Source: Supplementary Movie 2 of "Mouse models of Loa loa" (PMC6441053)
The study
The authors inject infectious-stage larvae of the human filarial worm Loa loa (from wild-caught Chrysops flies) under the skin of several immunodeficient mouse strains, and test how far the parasite develops in each. Adult females of this species carry their embryos in paired uteri; the larval stage normally released into host blood is called the microfilaria.

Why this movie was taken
It is part of the basic description of worms recovered from infected mice. It shows an adult female from a NOD.SCIDγc-/- mouse (lymphopenic, and lacking the common gamma chain used by several interleukin receptors), 5 months after infection, the time at which adults might be expected to reproduce. The worm is in ex vivo culture and has ruptured, so material from its uterus lies in the medium around it. The images look like plain transmitted-light microscopy, with no stain or fluorescent marker mentioned. It is a single panel with a circular field of view that shifts during filming. No clock or scale bar is visible in the frames supplied, and the paper gives no frame interval or scale.

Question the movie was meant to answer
What does the uterus of a female grown in this mouse contain, which forms can be seen, and do any of them move?

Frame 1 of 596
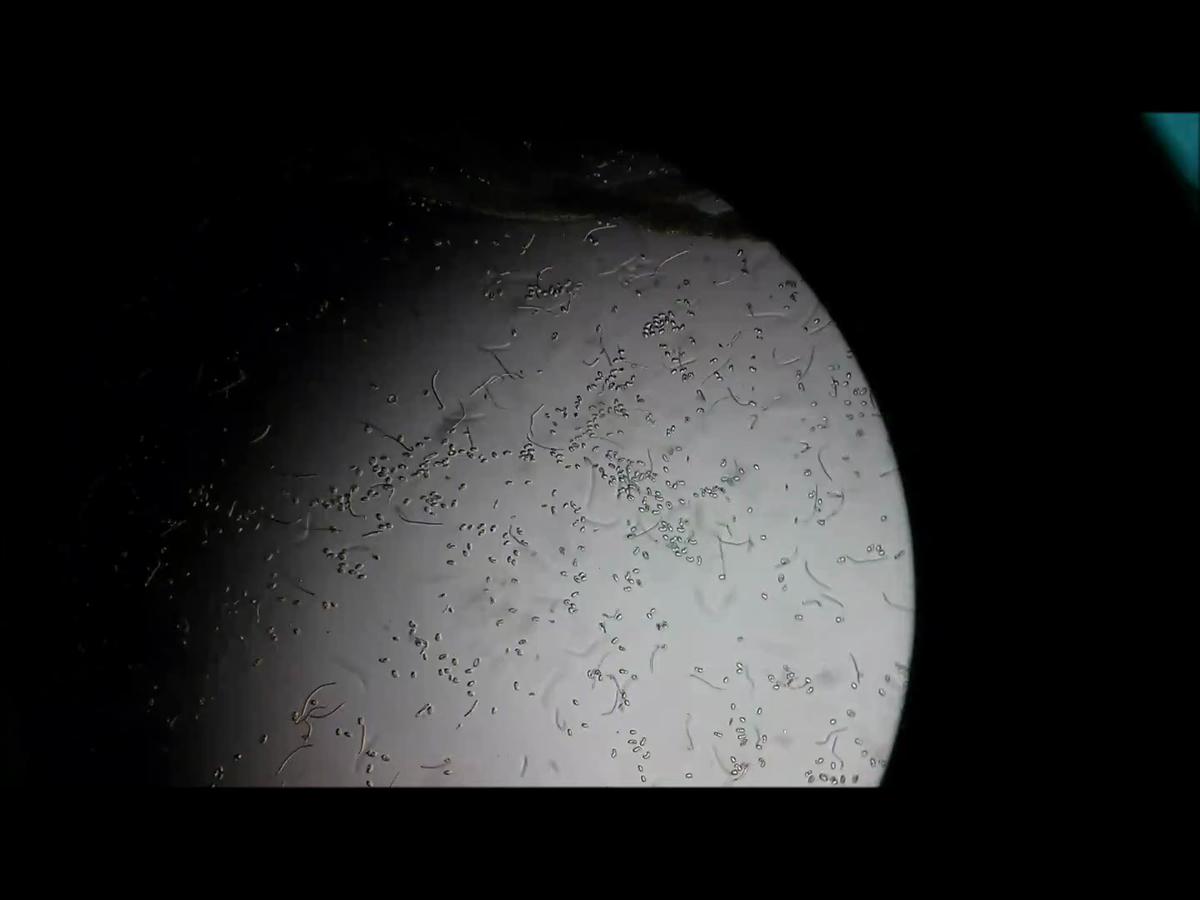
A female Loa loa is a production line for embryos: oocytes leave the ovaries, are fertilized by stored sperm, and develop as they travel along the paired uteri. In filariae generally, the rounded early embryo elongates and coils inside its egg membrane, then uncoils into a threadlike microfilaria, with the membrane stretching into a sheath in species such as this one. In the related filaria Brugia malayi the ovaries lie toward the tail, early embryos fill the uteri at midbody, and stretched microfilariae lie next to the vulva, which opens near the head (PMC3101188).

Here that order is lost, because the female has ruptured and emptied much of her uteri into the medium. The thick, dark structure along the margin of the field could be part of her body or reproductive tract pushed out of it. Around it lie many small oval bodies, scattered or clumped, which are probably eggs and early embryos, although some could be unfertilized or degenerating. Among them are many slender threads, straight or gently curved, with the form expected of microfilariae. Having both forms together suggests that this worm mated and that at least some embryos completed elongation in a mouse lacking lymphocytes and common gamma chain signalling.

The movie can now test whether those larvae are alive. Curved bodies in one frame do not show movement, so viability remains open; active bending, distinct from passive drift, would support it.

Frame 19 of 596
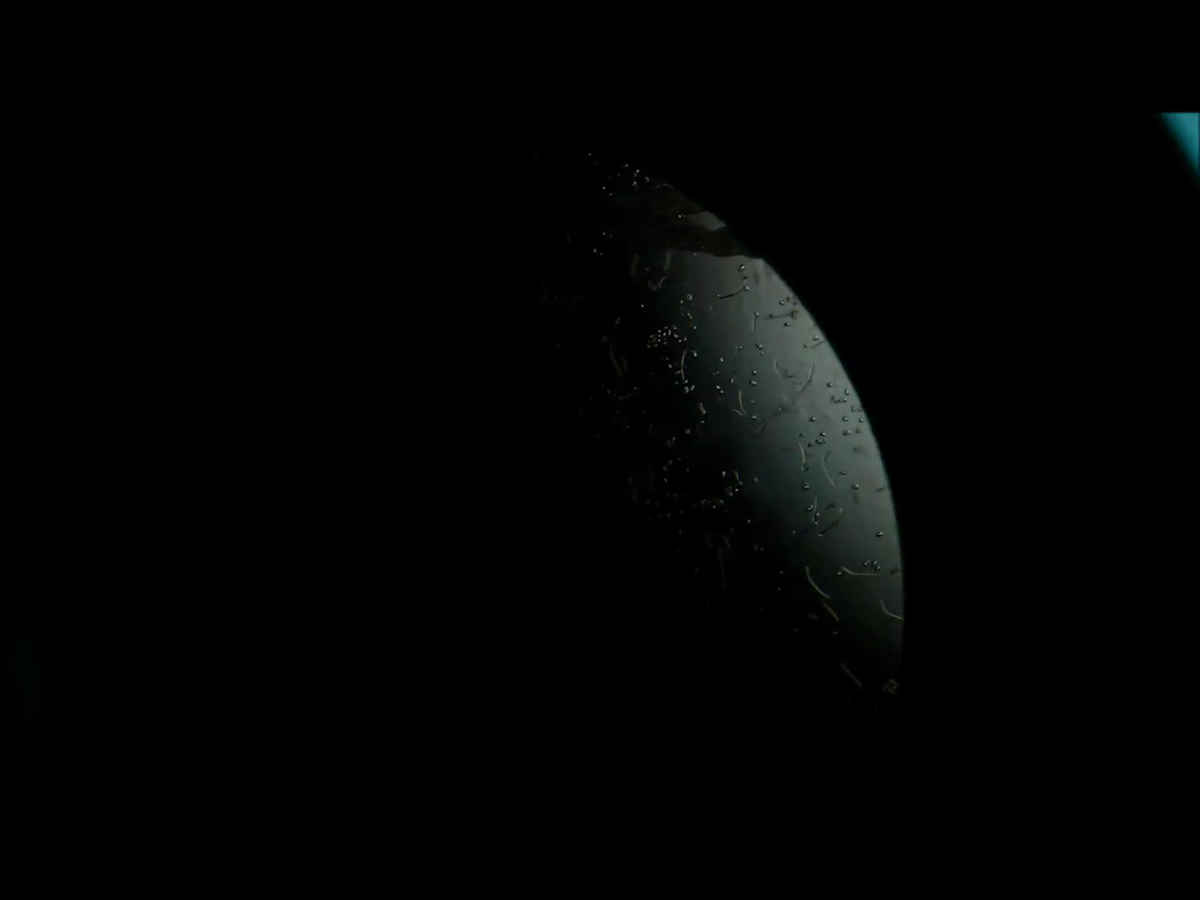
Some of the spilled larvae are alive and bending. Near the right edge of the spill, a short larva folded into a tight C opens into a nearly straight thread, then curls one end into a hook and partly unrolls it, while the egg pair beside it stays put. Close by, a longer larva lying across two eggs swings one arm from nearly straight to a sharp elbow and back again. Egg clumps throughout keep their arrangement, so flow cannot be refolding these larvae. They are probably contracting body-wall muscles on alternate sides, which implies working nerve and muscle in microfilariae formed in this mouse.

Many other larvae hold the same bends and neighbours over this short stretch. They could be resting, chilled, not fully mature or dead. The final darkening comes from lost illumination, so larvae that vanish there have not moved away.

The thick dark structure resolves into two strands that meet or cross. This could be one looped tube, or the paired uteri pushed out through the rupture.

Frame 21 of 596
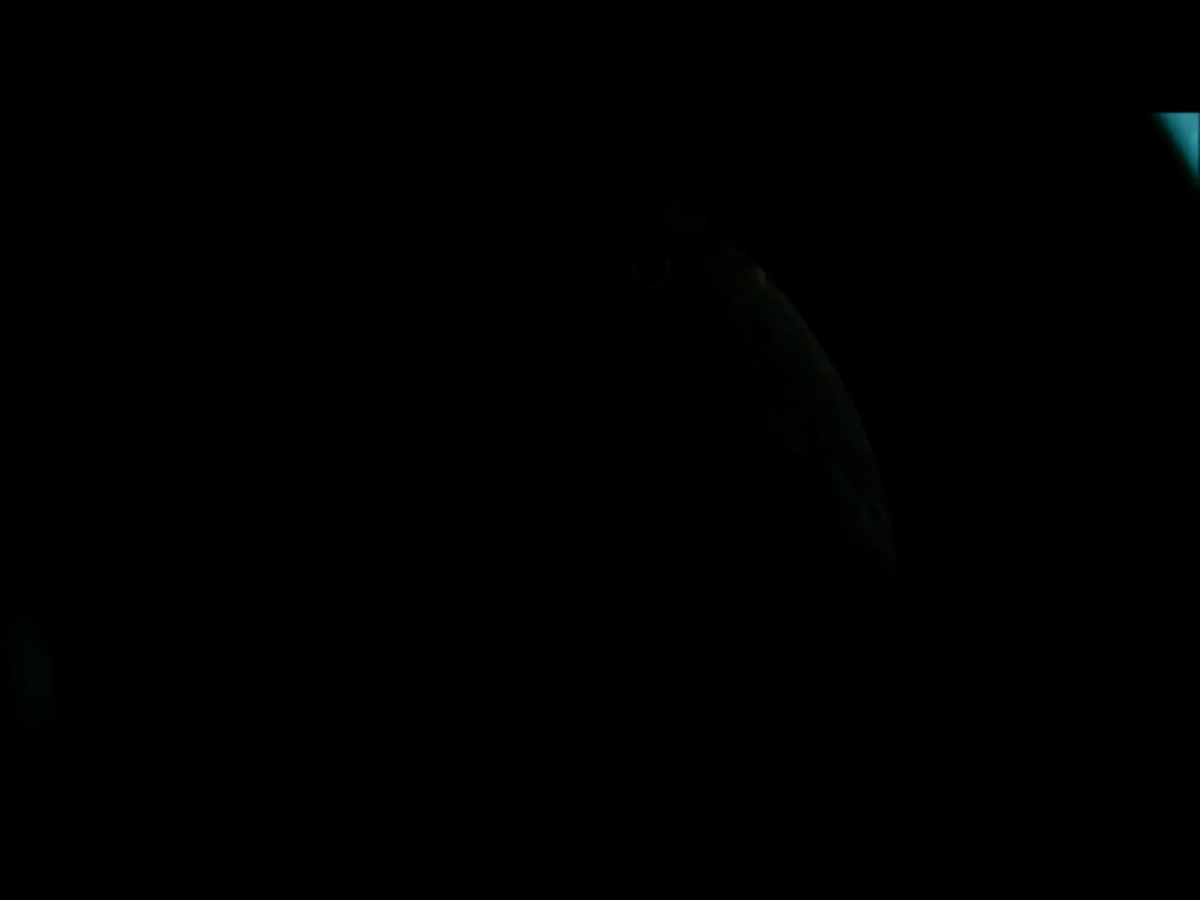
The spilled embryos and larvae show no biological change that can be read over these two frames. While they can still be seen, the eggs keep their spacing and the threadlike larvae keep their bends and neighbours. Then almost all the light is lost, and by the end no individual egg or larva can be followed. Some larvae briefly stand out more strongly against the dimming medium, which fits light catching their refractile edges at a low angle and not a change in the larvae themselves.

The loss of view is therefore not evidence of death, departure or paralysis. The larvae seen bending just before were in this same field, and two frames in failing light are too few to say whether they continue.

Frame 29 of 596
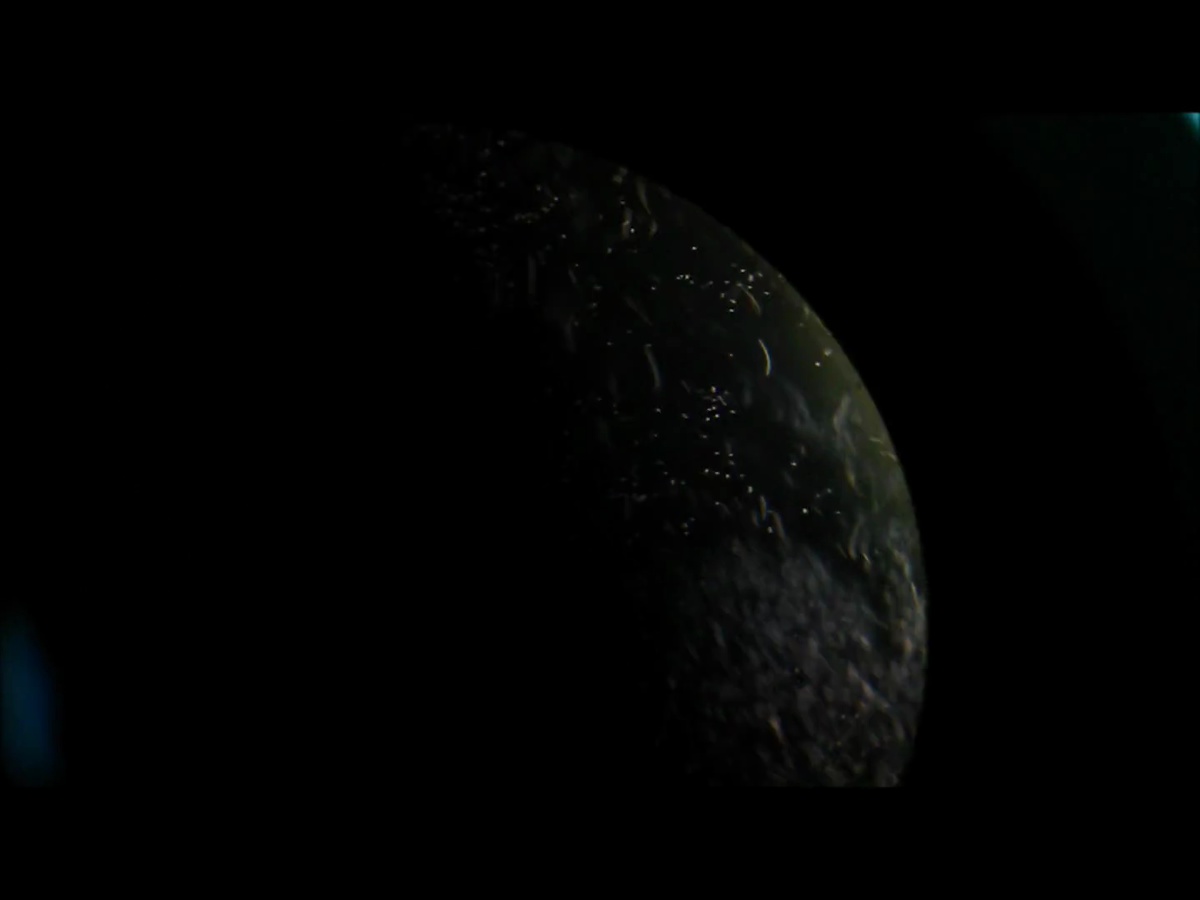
The light returns on a neighbouring part of the same spill, because the view has shifted during the dark by about half of its visible height. Larvae followed before the blackout cannot simply be matched by place. Many slender larvae lie here too among small rounded bodies, so eggs and elongated forms are mixed over a wide area. Oblique light makes their edges shine against a dark medium. It also reveals a densely packed mass beside the looser spill, probably eggs and embryos at mixed stages still held together after leaving the uterus, although body tissue could contribute. The tiny bright points may be glints from eggs, or granules and debris.

One well-lit curved larva keeps its bend and its place relative to nearby points as the view brightens, so it shows no active bending. Others seem to appear or lengthen only as light reaches them. Their similar slant may also be exaggerated, because edges at some angles catch oblique light better. Brightness is not a sign of life, and over so few frames a sluggish or immature larva could look just as still as a dead one.

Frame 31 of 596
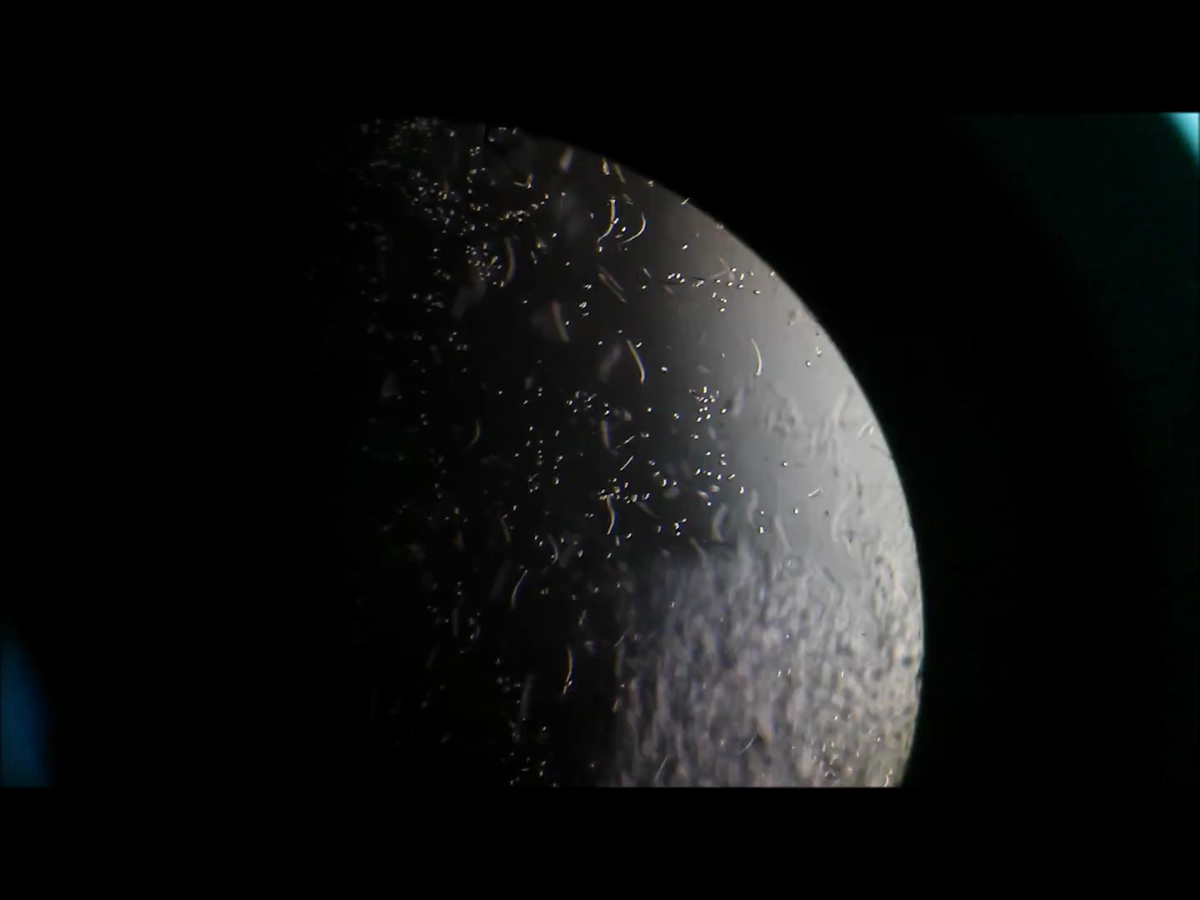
The spilled brood shows no readable movement here; returning light simply reveals more of it. The well-lit curved larva keeps its arc and its place beside the same egg cluster, so neither active bending nor drift is evident. Larvae that seem to appear farther into the spill are only newly lit.

The wider view strengthens the case for mixed developmental stages. Slender larvae, some nearly straight and others bent into C or shallow S shapes, lie among many compact bodies only a fraction of their length. That contrast fits embryos still rounded or coiled within their membranes beside elongated microfilariae, although glints can distort the apparent size of the compact forms.

Several larvae are blurred beside sharp ones, so the contents probably occupy several depths. The dense mass is also blurred; its shifting texture cannot be read as larvae writhing inside it. So short a stretch adds nothing to the earlier evidence of living larvae.

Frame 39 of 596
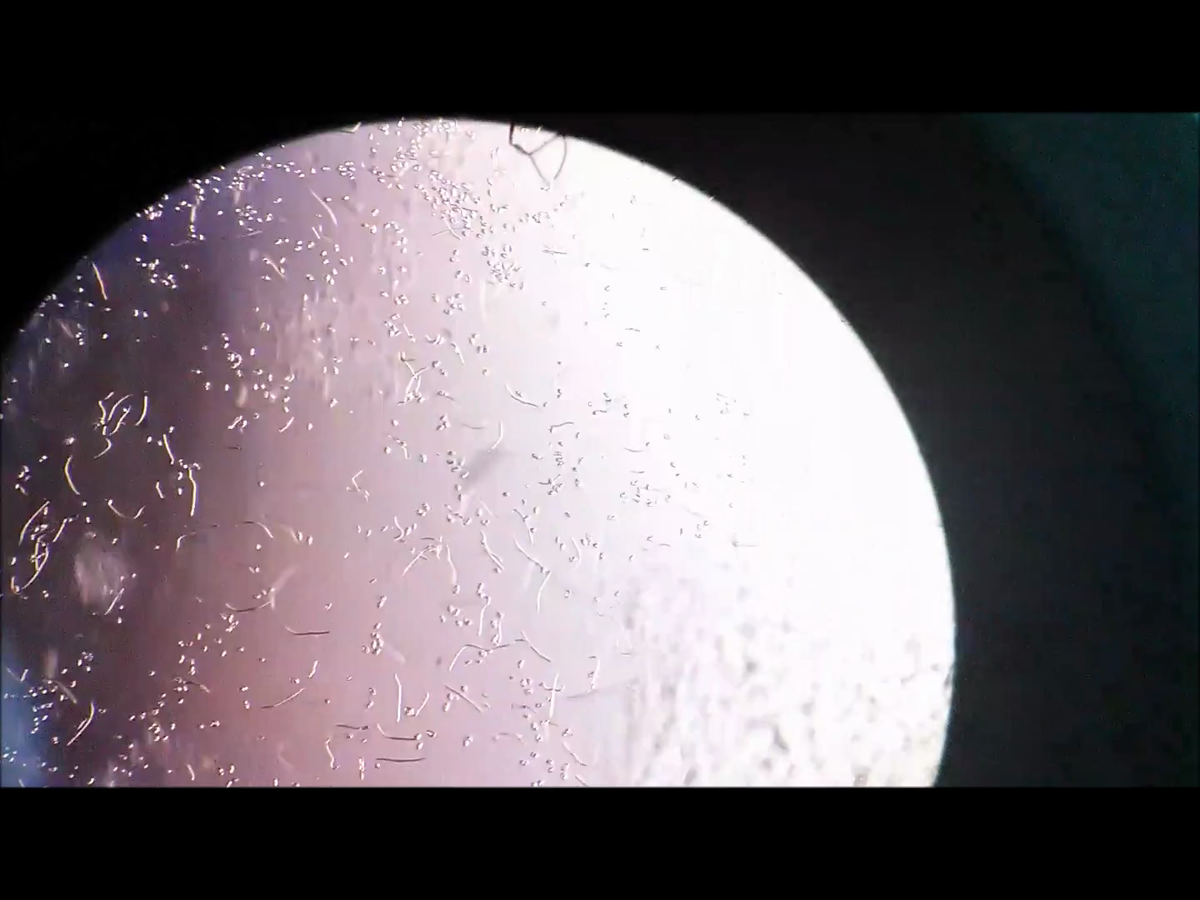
Larvae in this part of the spill are visibly alive as well. Beside egg clumps that keep their arrangement, one larva near the centre of the spill changes from a sharp kink to an open arc and then a fan-shaped smear, while barely shifting position. Larvae next to the upper egg cluster and in a group nearby also change their bends. Neither drift nor returning light readily explains this, because flow should also carry the eggs and brightening should not refold a larva.

Where this patch overlaps the one filmed before the blackout, the eggs still lie in the same pattern but many of the larvae between them lie in new postures. Lighting angle hides some larvae, so they cannot be counted, but more of them may be active than a few frames would suggest. Some blurred larvae beside sharp eggs are probably smeared by thrashing; others are probably out of focus.

Alternating contraction of body-wall muscles on opposite sides probably drives the bending, with little net travel in fluid. Other larvae hold their shape, and those fading in the brightest area are lost to glare, so the fraction alive remains unknown, as does infectivity.

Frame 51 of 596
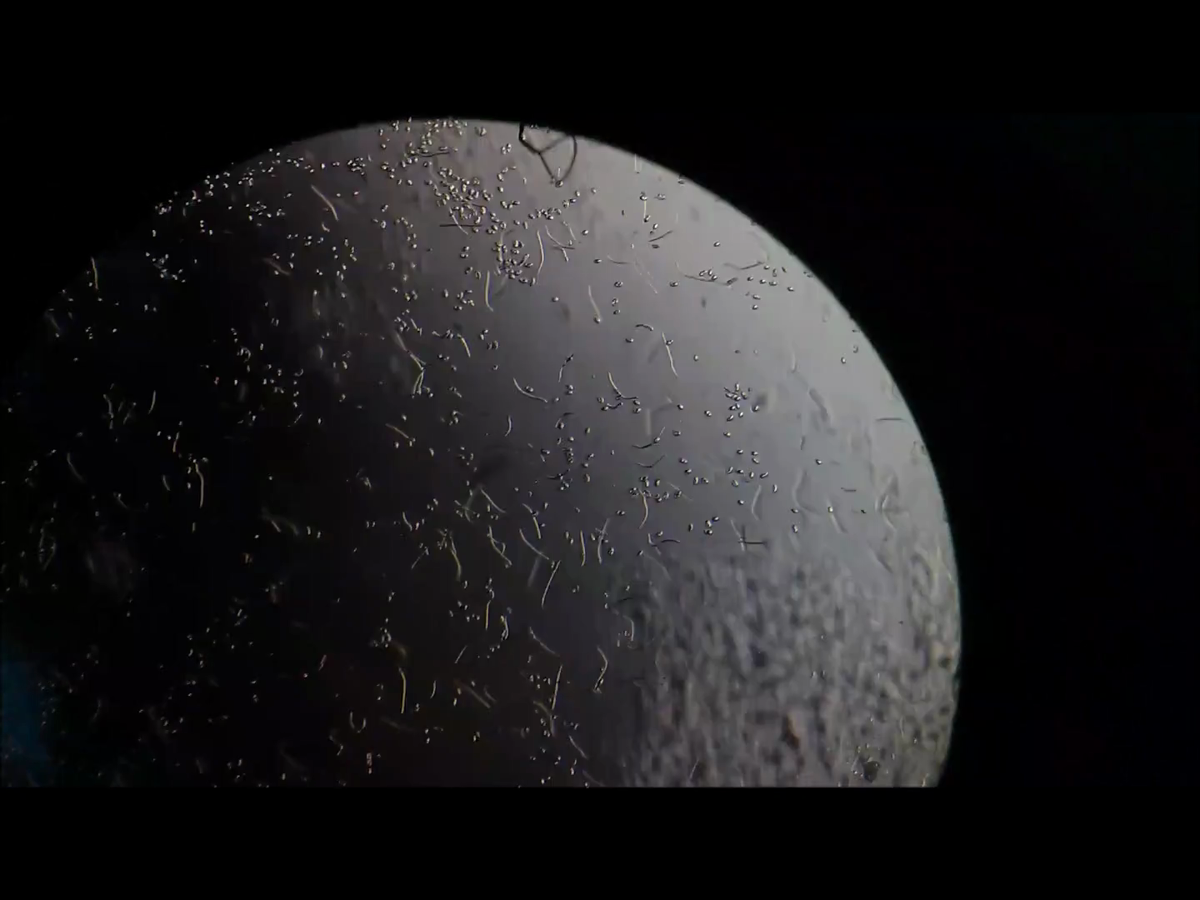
Some of the larvae keep bending in place while many others in the spilled brood hold still. The small kinked larva near the centre of the spill stays beside the same eggs but alternates between a crisp bend and a faint smear, as expected if its body-wall muscles are still contracting. Many other larvae keep the same arcs throughout; they could be resting, chilled, not fully mature or dead.

As glare recedes, oval eggs and slender larvae reappear between the central spill and the dense mass, confirming that they had not left. Lengthwise-lit larvae then vanish as the light fails while others stay bright, which is an effect of orientation.

Several blurred larvae keep the same soft outline and are probably out of focus and not thrashing. The dense mass also keeps its coarse mottling, consistent with packed uterine contents but too unsharp to stage or to show movement inside.

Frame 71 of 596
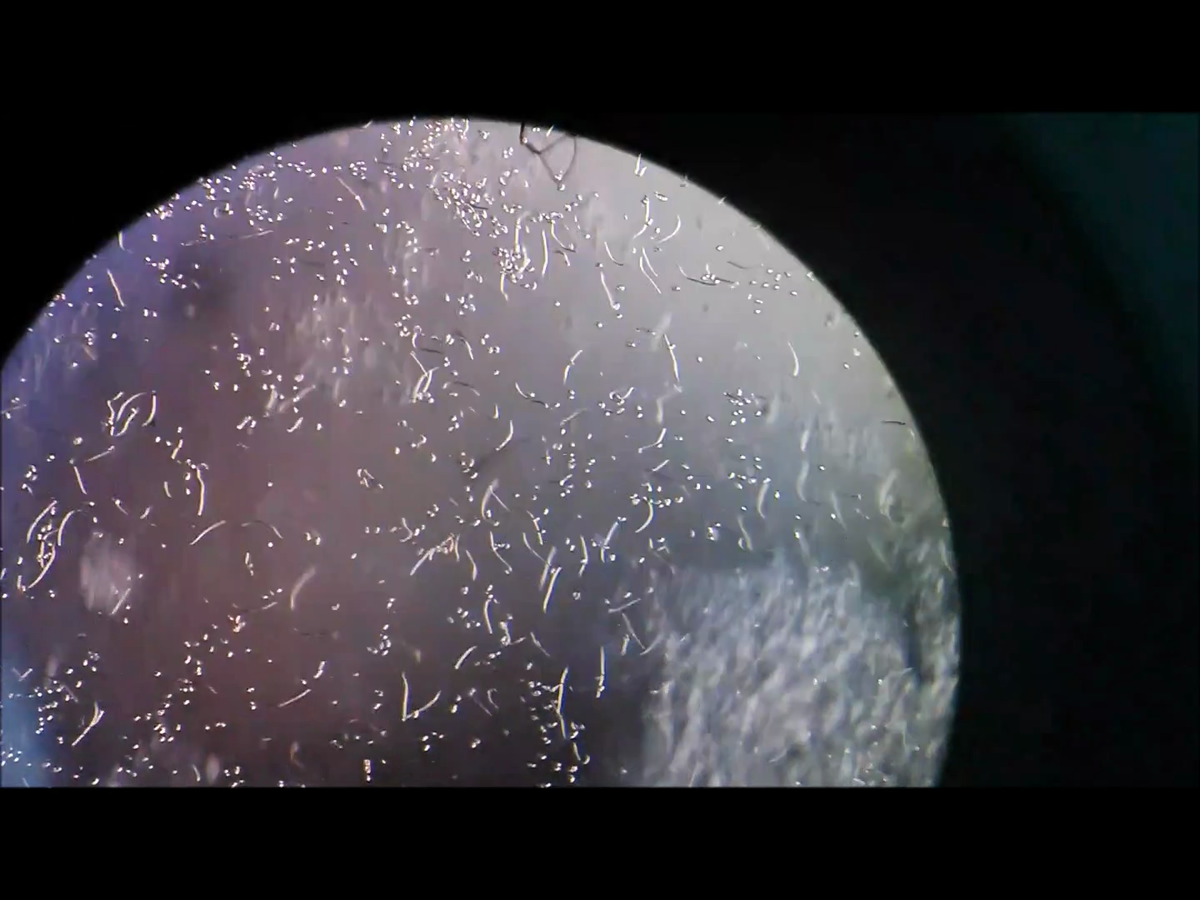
Individual larvae keep flexing at different speeds, while most of the spilled brood rests beside them. One short larva at the left side of the spill folds into a C, closes almost into a ring, then opens to a shallow kink without leaving its place. Nearer the edge, a larva beside a small egg cluster seems to go more slowly from nearly straight to a hooked arc. The eggs around both stay put, so flow is an unlikely cause; each larva is probably contracting its own body-wall muscles, and the lack of travel suggests that it gains little traction in fluid.

Just next to them, a long larva and a group of curved ones largely keep their bends, so inactivity is not explained by position alone, though rest and death remain indistinguishable. More larvae and eggs stand out only because the light becomes oblique again, and the dense mass's switch from dark mottling to bright relief has the same cause, giving no sign of movement inside it.

